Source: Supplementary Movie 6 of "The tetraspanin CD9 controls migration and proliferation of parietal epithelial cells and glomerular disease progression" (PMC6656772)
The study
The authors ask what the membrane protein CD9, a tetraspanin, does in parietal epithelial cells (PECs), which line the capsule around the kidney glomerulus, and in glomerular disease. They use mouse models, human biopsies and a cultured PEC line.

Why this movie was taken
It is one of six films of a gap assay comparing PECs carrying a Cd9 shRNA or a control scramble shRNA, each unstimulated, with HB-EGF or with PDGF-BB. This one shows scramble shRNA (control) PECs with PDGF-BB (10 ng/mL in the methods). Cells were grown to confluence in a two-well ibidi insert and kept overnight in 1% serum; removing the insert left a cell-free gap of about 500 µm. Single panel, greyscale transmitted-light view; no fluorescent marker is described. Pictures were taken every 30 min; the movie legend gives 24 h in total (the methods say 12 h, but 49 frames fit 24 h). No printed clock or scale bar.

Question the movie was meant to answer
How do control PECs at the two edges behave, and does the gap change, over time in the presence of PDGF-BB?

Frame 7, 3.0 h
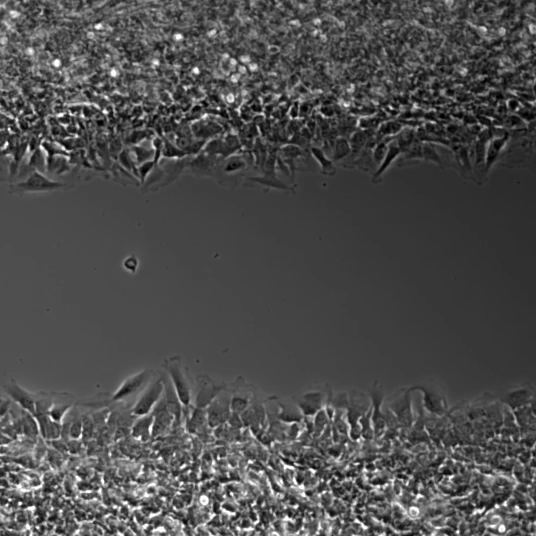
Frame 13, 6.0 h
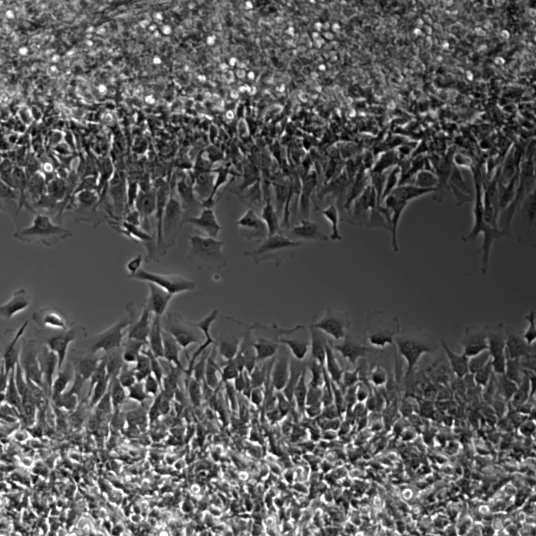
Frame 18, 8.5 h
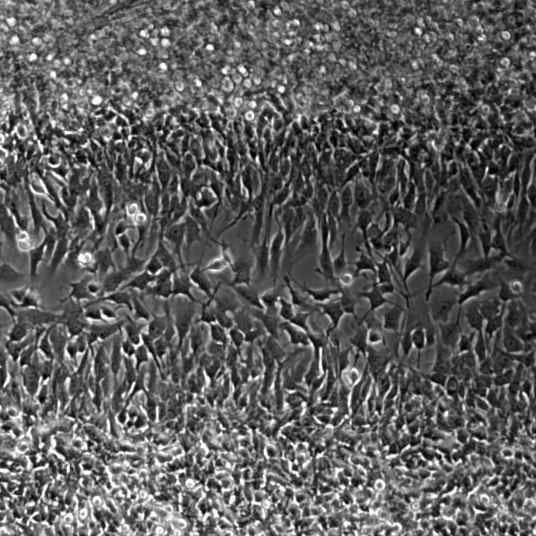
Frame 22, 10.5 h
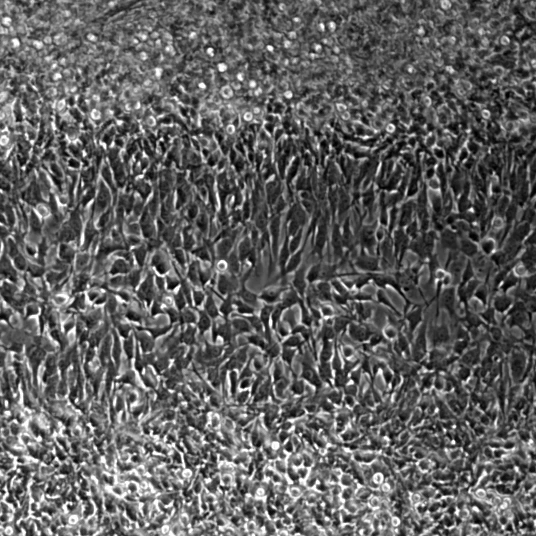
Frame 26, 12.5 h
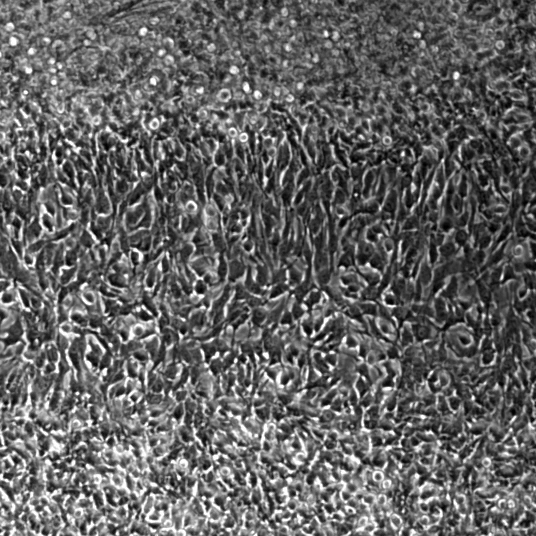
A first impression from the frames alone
Bright rounded pairs appear nearly together as the two sheets meet. Seen: a round cell at 8 h is replaced by a pair at 8.5 h, and several other bright pairs or doublets are visible at 8.5 h on both sides of the seam, whereas few were visible during the advance to 6 h. The notes report that most of the conspicuous ones vanish by 9 h. Inference: cells kept overnight in low serum would probably need longer than 8 h to go from quiescence to mitosis, so PDGF-BB alone is a poor explanation for this timing if the pairs are mitoses. Stretch is known to push G2 epithelial cells rapidly into division, so spreading could release a waiting pool. Collision-induced rounding or detachment is an alternative.

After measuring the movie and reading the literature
Scattered cell pairs, not a proven closure burst
Three bright cell pairs do appear in one picture as the gap closes, and two of them look like ordinary divisions, but a similar event was seen hours before the sheets met and another in a film without growth factor, so these films do not show that the meeting of the sheets triggers them.

The tests that would decide this, chromosome imaging and per-cell event rates, cannot be made from these films. What follows is about bright round objects and pairs.

When the two control PEC sheets meet in PDGF-BB, frame 18 (8.5 h) shows three bright doublets on the left of the upper sheet, within about 195 um, with no splice or focus jump. Two of three (A and B) are equal pairs with flat cells at their sites by 9.0 h, as expected of daughters. The third follows one round cell and leaves one small bright body, so it may be dying or detaching. Objects across the seam are single bodies, so 'both sides' is too strong.

Is the meeting the trigger? One complete round-pair-flat sequence occurs at 4.0-5.0 h, before any bridge, and one doublet at 7.0 h. Aligned to closure, bright objects per covered area go from 0.82 before to 2.22 at closure and 1.93 later; 14 of 30 later five-frame windows are as high or higher. Frame 18 has four objects, as do 33, 35 and 42. At the later rate a frame with four has probability 0.13.

Some results go against my reading. The count does rise at closure in 5 of 6 films, and 2 of the 4 clear main-movie doublets are in frame 18. In the other five films, however, only 1 of 27 clear doublets falls in the five frames from closure, and none of the five has a peak confined to it. The rise could be elapsed time, more cells in view, easier detection or a real increase. I did not test the spatial clustering.

PDGF-BB is not required for every event: the unstimulated scramble film has one full sequence at 8.5-9.5 h, and the HB-EGF film a dumbbell at 9.0 h. Whether PDGF-BB changes the rate is untested here; the paper's Ki67 data after 24 h say proliferation rises.

Stretch release of G2 cells has a close precedent in MDCK sheets, where the burst comes 1-2 h after stencil removal and ends by 4 h (PMC7617330). The present timing does not match. I infer ordinary asynchronous division with some rounding or death (about 75%); a delayed pool remains possible but is not needed.

The paper plots gap area from these films (Fig. 5c,d); in the passages I found, main text, peer review and reporting summary do not discuss division in them. Histone and FUCCI imaging at 5 min would settle it.

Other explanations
(1) Stretch-released G2 pool: 10%. For: known in MDCK after stencil removal; counts rise as cover completes in 5 of 6 films. Against: the known burst is at 1-2 h and back to basal by 4 h (PMC7617330), while this cluster is at 8.5 h and counts stay up. Cell-cycle phase cannot be read.
(2) Collision-induced rounding, death or detachment for all three pairs: 10%; for C alone about 50%. Against for A and B: equal pairs, flat within 30 min, behind the front.
(3) PDGF-BB: not required for all such events, as 1 full sequence occurs in the unstimulated film. It may raise the rate (the paper's Ki67 data); 1 film per condition cannot test this.
(4) Contact itself as trigger: about 4%. Against: 1 full sequence at 4.0-5.0 h, before contact. For: the rise at closure.
(5) Imaging artefact or splice: about 1%.

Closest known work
PMC7617330 (opened, passages): dense but cycling MDCK sheets hold G2-halted cells; stencil removal or stretch gives a mitotic burst at 1-2 h, back to basal by 4 h. Same: insert removal and division in an expanding sheet. Differs: cell type, timing (here scattered events and a cluster at 8.5 h), no cell-cycle marker. What is left as new: nothing established. It cites Gudipaty 2017 and Streichan 2014 (neither opened). PMC4696517 (abstract only): mitotic cells round, divide and return to confinement. PMC5104517 (abstract only): strain in MDCK gives S/G2 accumulation without division unless Wnt is added. PMC6656772 (source, opened in passages): Ki67 data above.

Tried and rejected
Ring threshold >45: its late rise is mostly ordinary bright borders, so not used. Pair rule: many false late pairs, so 100 crops were shuffled and scored by eye (31 called clear); one scorer, who already knew the frame 18 doublets, so not fully blind, and the same pair may recur. Suspected division at 5.5-6 h at lower left: one rounded moving cell. Debris cell in the gap as source of C: lost after about 6.5-7 h, neither shown nor excluded. Poisson with assumed rates was replaced by the measured later rate; objects recur between frames, so these are rough. First detector run returned nothing.

